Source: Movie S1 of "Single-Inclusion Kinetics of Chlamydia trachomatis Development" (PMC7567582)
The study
Chlamydia trachomatis lives inside host cells in a vacuole called the inclusion and has two main cell forms, the replicating, non-infectious reticulate body (RB) and the infectious, non-replicating elementary body (EB). The authors combine mathematical models with live imaging of promoter reporters in individual inclusions to ask what controls RB-to-EB conversion.

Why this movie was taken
It is part of the basic description of the live reporter system. Host cells (Cos-7, the paper's default line; by default also in cycloheximide, which blocks host cell division) were infected with purified EBs of C. trachomatis serovar L2 carrying hctAprom-Clover. Green is Clover, a GFP variant driven by the promoter and first 30 nucleotides of hctA, a gene for a histone-like protein that helps condense the EB genome; it was designed as an EB reporter. Grey is transmitted light (DIC). Single overlaid panel, widefield, 20x objective, one image every 30 min from 10 to 48 h after infection. No scale bar or printed clock.

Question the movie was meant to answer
How do inclusions develop, and when and where does the hctA reporter signal appear and change, within and between inclusions?

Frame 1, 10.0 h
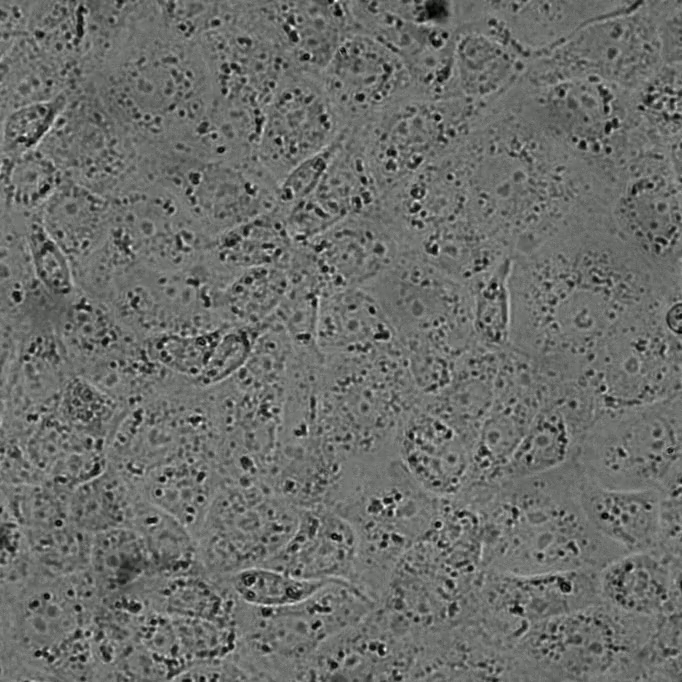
Chlamydia trachomatis is at the hidden, early stage of its cycle here, inside a nearly confluent sheet of Cos-7 cells. An infectious EB enters a host cell, stays within a membrane-bound inclusion, and unpacks its condensed genome to become an RB. RBs divide using host nutrients, and later some convert back into EBs, the only form that can infect new cells. Histone-like HctA helps recompact the DNA during that return, so Clover made from the hctA promoter should report when conversion begins in each inclusion. It reports promoter activity and accumulated protein, not infectivity itself, and a stable fluorescent protein would outlast the promoter's activity.

At 10 h no Clover is detectable in any cell, so hctA is off or below detection. In other work, RBs only begin dividing at about 9-12 h, with barely more than one bacterium per inclusion at 12 h (PMC5752669), so most inclusions should still be tiny; none stands out from the cytoplasm. The dark granules ringing many nuclei are probably host lipid droplets and vesicles, and could mask small inclusions. The hosts look healthy, mostly flat and spread with clear nuclei and nucleoli, alongside a few narrow, spindle-shaped cells. With cycloheximide blocking host division, later growth inside these cells should be mainly bacterial.

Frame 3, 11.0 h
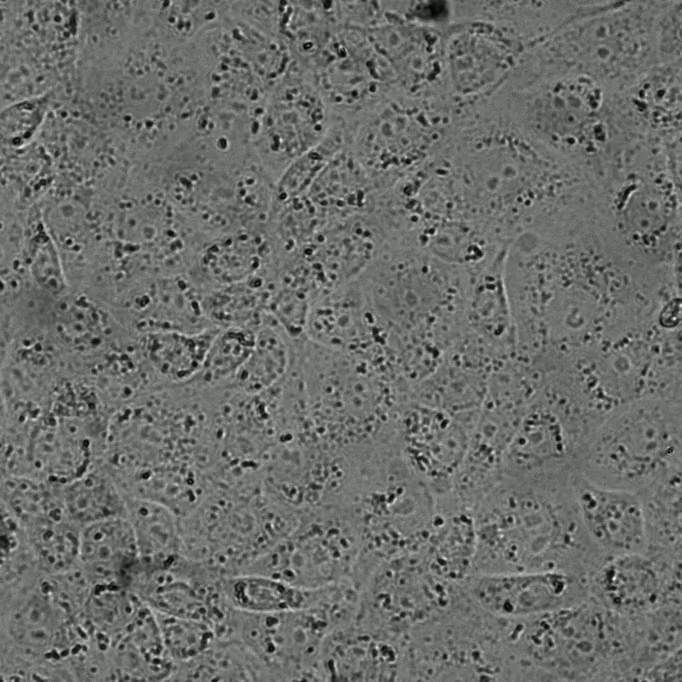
Conversion to EBs still has not become detectable: no host cell shows Clover through 11 h, and no inclusion can be picked out among the host granules. The silence fits a bacterial population that is only multiplying as RBs, but RB division itself cannot be seen here. In other work, hctA is a late gene, and a small RNA, IhtA, also blocks translation of its message in RBs by pairing near the start of the coding region. Because the reporter carries the first 30 nucleotides of hctA, it may be held down at both steps, so the absence of Clover does not prove that the promoter is off.

The Cos-7 cells remain alive and active. Their perinuclear granules regroup within half an hour, probably by transport along microtubules, and some cells shift their outlines slightly while nuclei and nucleoli stay intact. These movements look like ordinary host traffic, with no sign yet of organelles being displaced by a growing inclusion.

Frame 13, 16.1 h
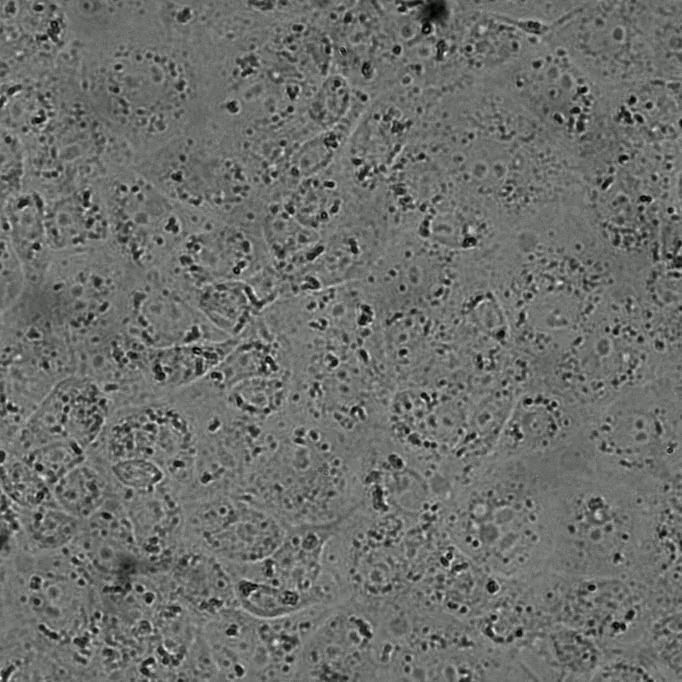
The infection is still before detectable EB formation: no host cell shows Clover up to 16 h. That delay fits conversion being held off while RBs multiply. In other work the chlamydial doubling time is about 1.8 h from 12 h onward (PMC5752669), so roughly two doublings could have passed with no hctA signal.

In two neighbouring Cos-7 cells, smooth, bright vacuoles now sit beside or over the nucleus, amid the granules. Small bright refractile spots marked the same perinuclear places for the last few hours, and look like the same bodies seen out of focus. They could be young inclusions, which usually settle near the nucleus after dynein carries them along microtubules, but ordinary host vacuoles look the same without a bacterial marker.

The hosts remain mobile: elongated cells shorten or spread, neighbours shift, and granules regroup around nuclei. The apparent swelling of granules and rounding of cells around 15 h was mostly focus drift, since it reverses by 16 h. No widespread host death or clear displacement of nuclei is visible, so the bacterial burden probably remains small.

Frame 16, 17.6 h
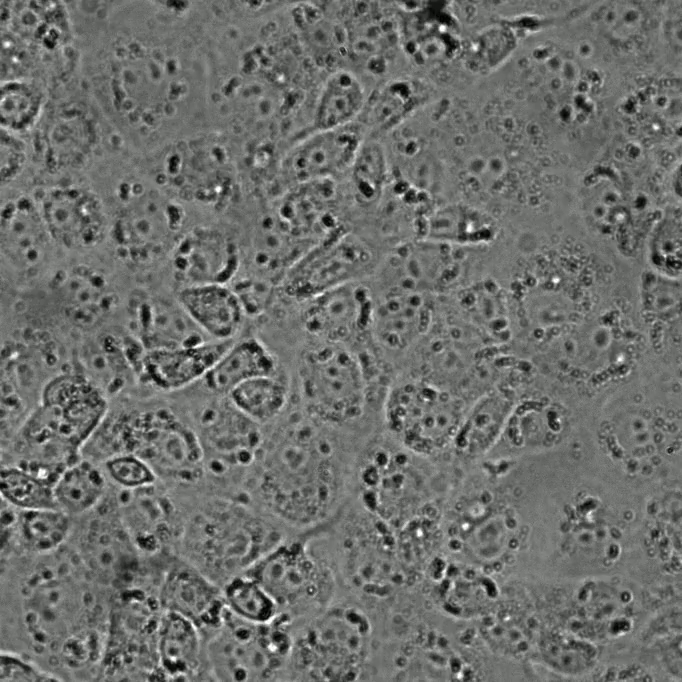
The bacteria still show no detectable step toward EB formation: no host cell shows Clover by 17.6 h, so any RB multiplication remains hidden. One of the two perinuclear vacuoles suggested as young inclusions persists as a distinct pale disc through 17.1 and 17.6 h and is slightly wider than at 16.1 h, with a separate small bright spot beside it. Its neighbour is harder to follow among the granules. Persistence with slow widening is what an inclusion filling with RBs should do, so this strengthens that reading a little, although a host vacuole could also swell.

The Cos-7 cells continue to change shape. One granule-rich, crescent-shaped cell near the lower edge of the sheet contracts into a compact oval between 16.6 and 17.1 h, then stays compact, probably through actomyosin contraction and loss of adhesion at its ends. Its nucleus remains visible, so death need not be the cause. The bolder outlines of many other cells appear together and are mostly focus, not rounding of the whole sheet.

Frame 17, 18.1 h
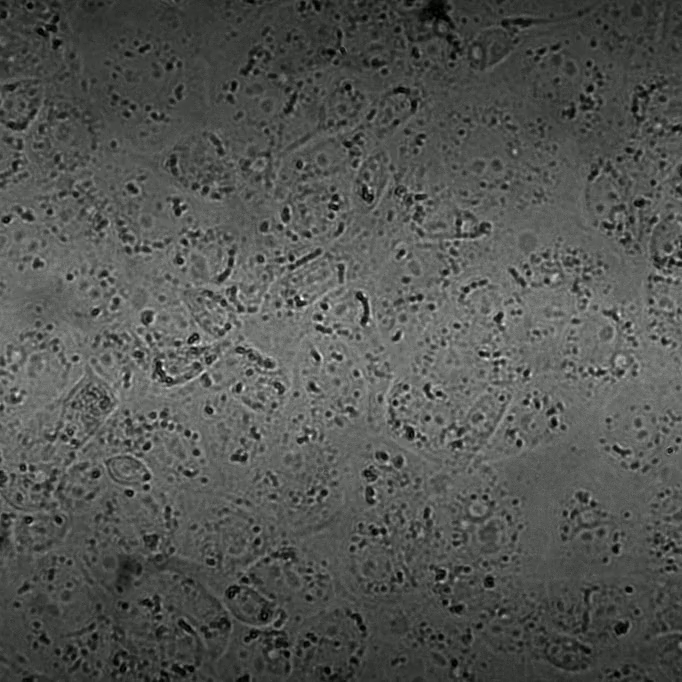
The bacteria still show no detectable commitment to EB formation: Clover has not appeared in any host cell at 18.1 h. The field is now darker toward its upper and lower edges, which is a change in transmitted light and not a fluorescent signal.

Smooth, round vacuoles are clear beside the nucleus in a few Cos-7 cells. The one followed since 16 h is about a third wider than it was two hours ago, with granules gathered along its edge, as expected for an inclusion whose RBs are multiplying. Others have only now come into focus as small pale discs. Their identity is still open without a bacterial marker, because host vacuoles could look the same.

One granule-rich host cell at the left side of the sheet has gone from a lobed to an angular outline with straight edges, probably as contractile tension pulls between adhesion sites. The softer outlines of many other cells are mainly focus, not spreading.

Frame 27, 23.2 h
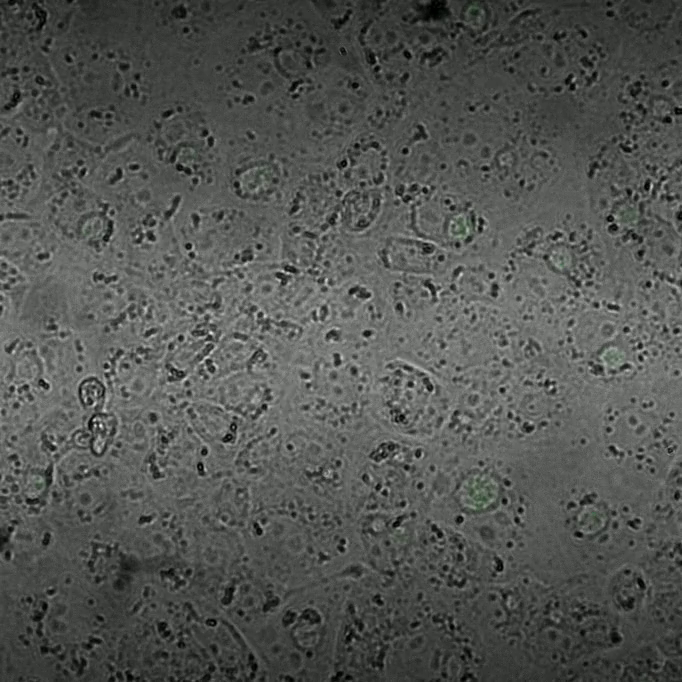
The chlamydiae have begun expressing the late hctA program, the first visible sign of RB-to-EB conversion. The first traces of Clover appear in two inclusions at 20.6 h, in about six by 21.7 h and in about a dozen by 23.2 h. Promoter activity probably began earlier, since Clover must be translated, fold and accumulate.

The signal lies only inside round vacuoles beside host nuclei. Several were smooth and Clover-free at 18.1 h, so those were young inclusions. The brightest has roughly doubled in width since then, presumably through RB division and membrane growth. Its grainy signal suggests that some bacteria, or clusters of them, express more than others. Neighbouring inclusions are smaller or dimmer, so onset is staggered, perhaps because of differences in entry time or starting growth.

The angular host cell draws into a teardrop at 18.6 h and by 19.1 h is three unequal, rounded, Clover-negative bodies that have not respread. It is probably blebbing or fragmenting as it dies; the three unequal bodies are a poor match for two daughters.

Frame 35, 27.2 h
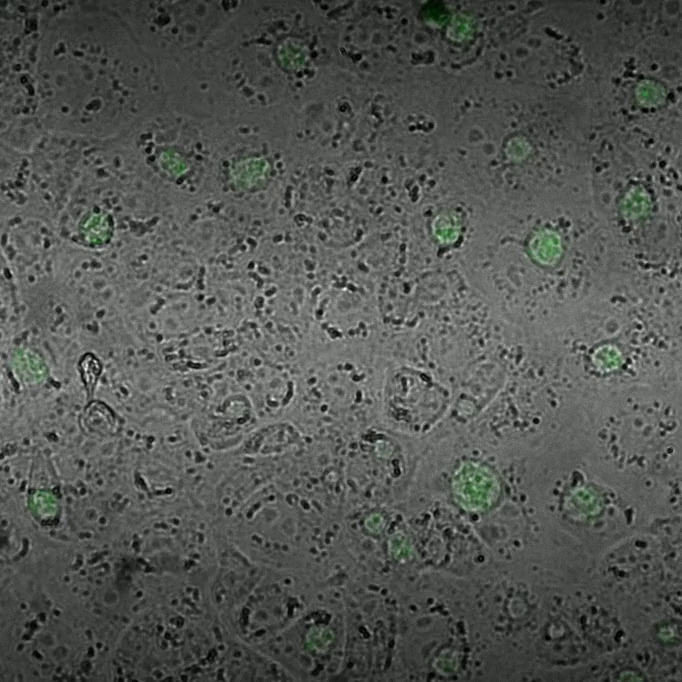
More inclusions have entered the hctA program, and those already expressing it have accumulated more Clover: about a dozen were positive at 23.2 h and some two dozen are now, the newest barely above background. Newcomers join through 24.7 and 25.2 h, so onset is still spread over hours.

Inclusions brighten more than they widen. The largest widens by about a third while its mean Clover roughly doubles, and one small inclusion beside a nucleus becomes bright with little growth, so size alone does not set the signal. Bright grains throughout many inclusions fit subsets of bacteria converting while others presumably remain dividing RBs, but single cells are not resolved. Dark host granules, probably lipid droplets and vesicles, crowd around many inclusions. Some smooth vacuoles remain dim or Clover-free and may be late inclusions, whereas many hosts show none.

The smallest of the three Clover-negative host bodies is lost, and the other two become a teardrop and a broader body joined by a thin strand and keep changing shape. That weakens my reading of a dying cell; retraction or incomplete division is also plausible.

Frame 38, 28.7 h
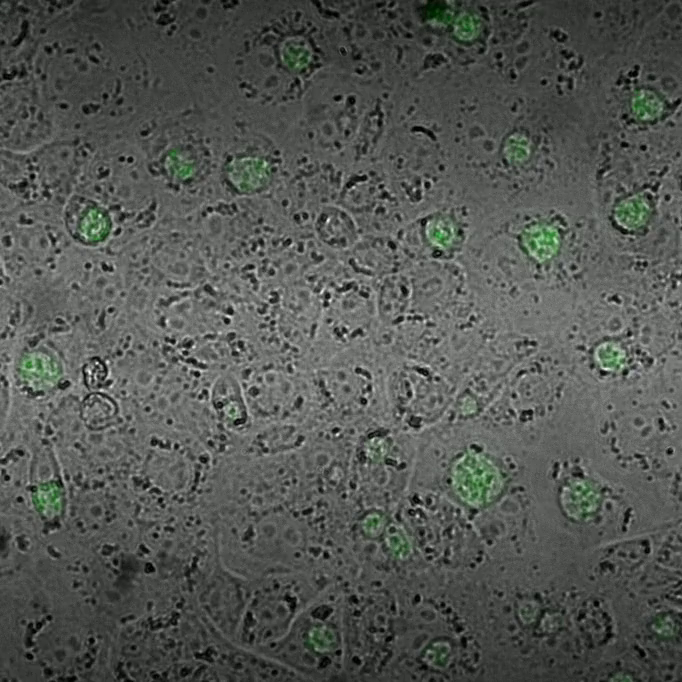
Late-starting inclusions are now joining the hctA program. Several smooth vacuoles that were dim or Clover-free at 27.2 h carry faint, patchy Clover by 28.7 h, including a neighbouring pair near the lower right of the sheet, which supports reading them as late inclusions. Because leaders and latecomers share the same medium, onset probably depends on each inclusion's own history of entry and RB growth, or on its host cell, more than on a common external cue.

Established inclusions keep their Clover and widen only slightly. Focus changes alter their brightness from frame to frame, so I would not read a rate of accumulation from this interval.

One host with a small, weakly positive inclusion retracts from a broad, lobed shape into a narrow capsule around it, and Clover remains confined to the inclusion, with no sign of lysis. The two Clover-negative host bodies draw together as their connecting strand shortens, which argues against a completed separation but does not settle whether they are dying.

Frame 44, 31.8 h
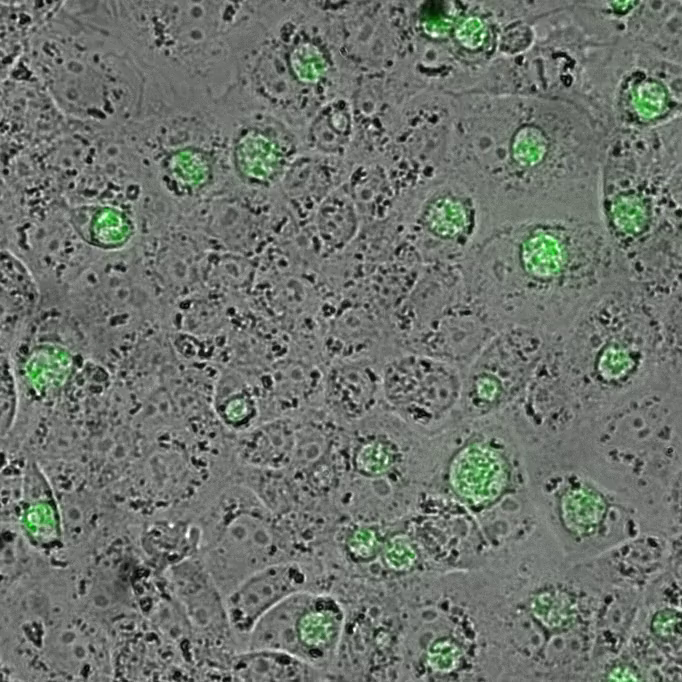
Late-starting inclusions are now both growing and accumulating Clover, so RB multiplication and conversion appear to overlap. Several that were small and patchy at 28.7 h, including one in the thin host beside a nucleus, are wider and evenly populated with bright grains by 31.3 h, while the largest inclusion widens only slightly. Every inclusion jumps in brightness at 31.8 h together with the background, so that final step is mainly an imaging change and not a burst of hctA expression.

The neighbouring pair near the lower right becomes one broader inclusion by 29.3 h. This fits homotypic fusion, which in L2 depends on the inclusion-membrane protein IncA, although overlap is possible. Another touching pair stays separate, perhaps because a host membrane divides them.

The two Clover-negative host bodies overlap, then flatten from 30.3 h into a ruffled, granular patch, leaving a few granules beside an inclusion. Respreading, engulfment or breakdown could explain this.

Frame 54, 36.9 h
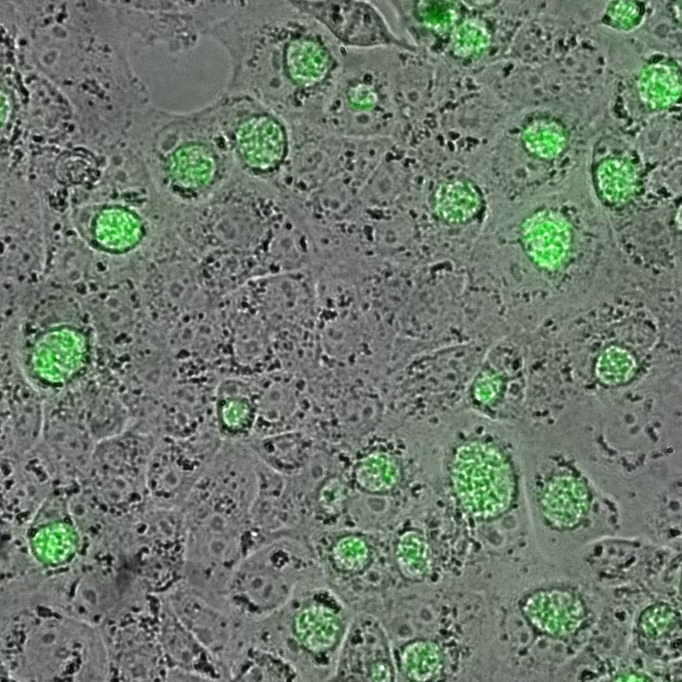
Most established inclusions are still expanding while Clover-positive bacteria fill them, so net bacterial growth appears to continue alongside conversion to EBs. The largest widens by about a third and becomes longer than wide, perhaps shaped by its host; the left-hand and lower-right inclusions widen clearly. One small inclusion beside a nucleus barely grows, so growth rates differ between hosts.

A latecomer in the upper part of the sheet, barely positive at 31.8 h, is clearly so by 33.3 h, and soon carries its Clover mostly in the half facing the nucleus: by 36.9 h that half is about twice as bright. The left-hand inclusion holds bright patches at two opposite sides. Converting bacteria may be clustered there, or crowded against one side. The touching pair moves apart, which supports separate inclusions, possibly in different hosts.

Some Clover-negative hosts divide. At 32.8 h a granule-rich cell holds a central bar like a metaphase plate, and by 33.3 h its granules lie in two groups within ruffled bodies. Another rounds around a similar bar at 35.8 h and is elongated by 36.3 h with a mass toward each end, as in anaphase. I should correct my assumption that host division was fully blocked.

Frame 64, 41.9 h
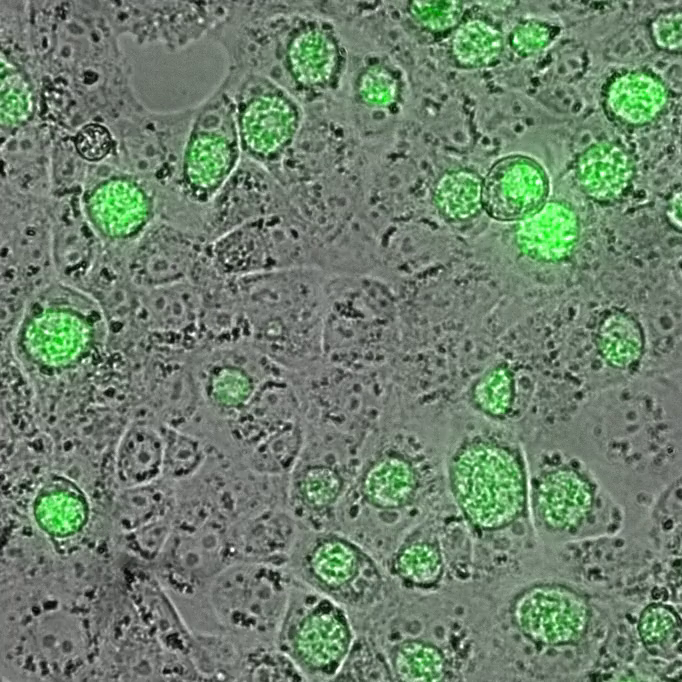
Infected hosts are beginning to lose their spread shape while the bacteria inside keep multiplying and converting. In the upper right of the sheet, one host draws in its edges from about 38 h and is a sharply outlined sphere by 40.4 h, still round at 41.9 h. Its Clover stays inside the inclusion, surrounded by clear cytoplasm, so this is not lysis or extrusion of a free inclusion. Loss of adhesion with cortical actomyosin contraction is likely, perhaps preceding death; mitotic rounding is possible, but no chromosome plate is visible. A Clover-negative host at the upper left breaks into several blebs at 38-39 h and is a compact granular sphere by 40.4 h, probably dying, so rounding is not limited to visibly infected cells.

Small inclusions keep catching up: the one near the top, the one in the thin host and a faint latecomer all widen and fill with Clover-positive grains. The slow-growing one at left centre widens while its mean Clover falls slightly and its total still rises, as if RB growth dilutes the reporter. In the middle-left, a tiny pale vacuole shows its first faint Clover by about 41 h, some 20 h behind the first inclusions. Along the top edge, another infected host crawls with its inclusion, so infection has not stopped motility.

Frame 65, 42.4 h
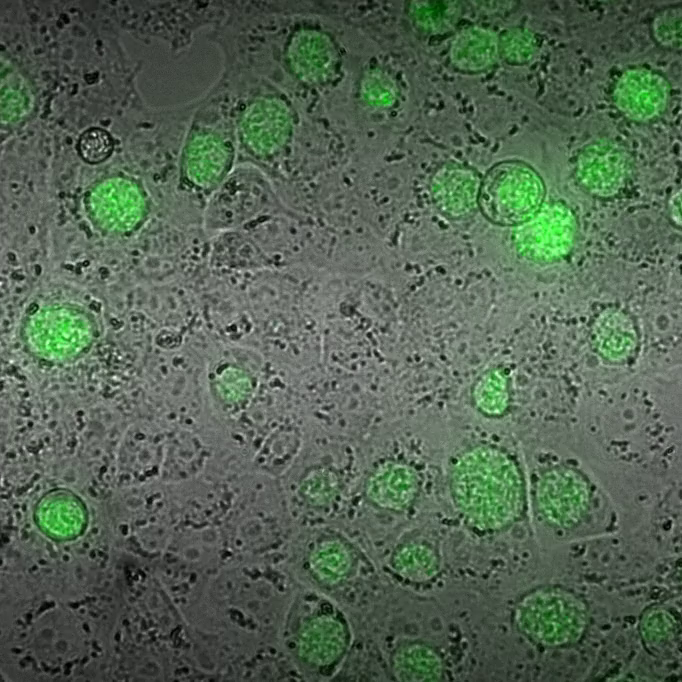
The chlamydiae show no clear new step in conversion over this half hour; the main change is in a second infected host. At the lower left, the host that still had a clear cytoplasmic cap beside its inclusion at 41.9 h has lost it by 42.4 h, leaving a compact, sharply bounded ball nearly filled by Clover-positive bacteria. Clover does not spread outside, so the inclusion stays sealed. The host has probably lost adhesion and drawn tightly around its inclusion.

Every inclusion that held Clover still holds it, and none has ruptured. Dimmer signal in most inclusions comes with a darker field and different focus, so it does not show hctA switching off. The earlier rounded host has now stayed spherical for about two hours, with granules in the cytoplasm around its intact inclusion. It shows no chromosome plate or cleavage, which makes ordinary mitosis somewhat less likely, although an arrested mitosis would look similar.

The infected host moving along the top edge carries its inclusion against a neighbour's, and that inclusion changes from pointed to round, probably as tension in the host relaxes. A boundary remains between the two inclusions, so this is contact, not demonstrated fusion.

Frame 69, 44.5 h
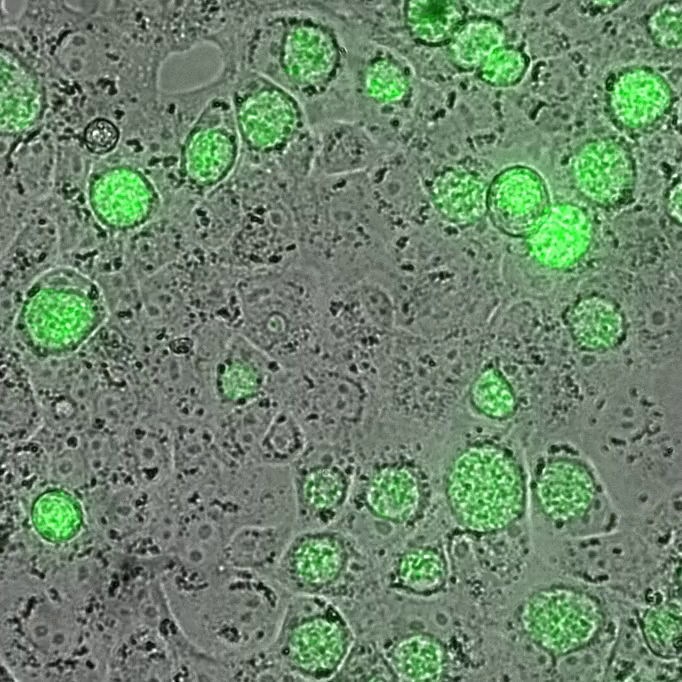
A few chlamydiae have only recently reached detectable hctA expression, about 20 h after the first inclusions. The tiny vacuole beside a nucleus in the middle-left of the sheet, faintly positive since about 41 h, is clearly Clover-positive from 42.9 h and a well-defined small ring at 43.9-44.5 h, far smaller than its neighbours. It is probably a slow or late-entering inclusion. Reinfection is less likely, because no inclusion in view has lysed and hctA normally needs many hours after entry, although debris is possible. A Clover-free vacuole to its lower left also persists, identity unknown.

The lower-left ball stays compact and sealed. The host of the large left-hand inclusion gradually draws into a compact, angular outline, with clear cytoplasm bulging above the inclusion, perhaps early loss of adhesion. The earlier rounded host stays spherical and intact. Meanwhile, cells near the top left advance into a bare gap and shrink it markedly, so the sheet still spreads. The sharper, brighter Clover everywhere at 44.5 h is mainly an imaging change.

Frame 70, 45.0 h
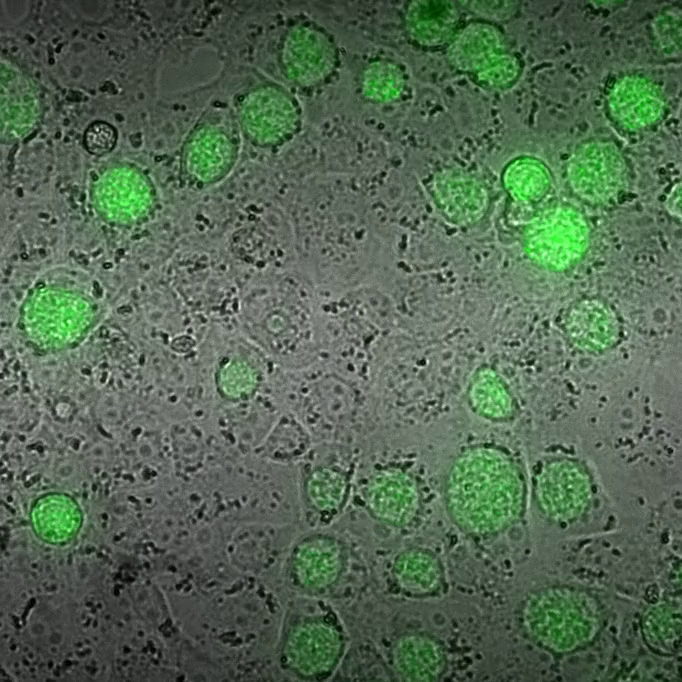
One infected host reaches a late crisis while its chlamydiae stay packaged. The host rounded since about 40 h no longer surrounds its inclusion as a sphere with a clear cytoplasmic rim. By 45.0 h the Clover-positive bacteria fill a compact, sharply bounded ball, and a granular, Clover-free body, probably collapsed or expelled host material, lies against it beside the bright inclusion below. Because Clover has not spread, the inclusion contents are not visibly released.

This could be host collapse around an intact inclusion, or an early stage of extrusion. In other work, extrusion uses actin and myosin to pinch off a membrane-wrapped inclusion, whereas lysis breaks the inclusion membrane before the plasma membrane. One half-hour step and no membrane marker cannot separate these. The reorganization makes arrested mitosis less likely.

Elsewhere, the inclusions keep their grainy Clover, and the tiny late ring persists without clear growth. Their dimming follows uneven illumination and refocusing, so it does not show falling hctA activity.

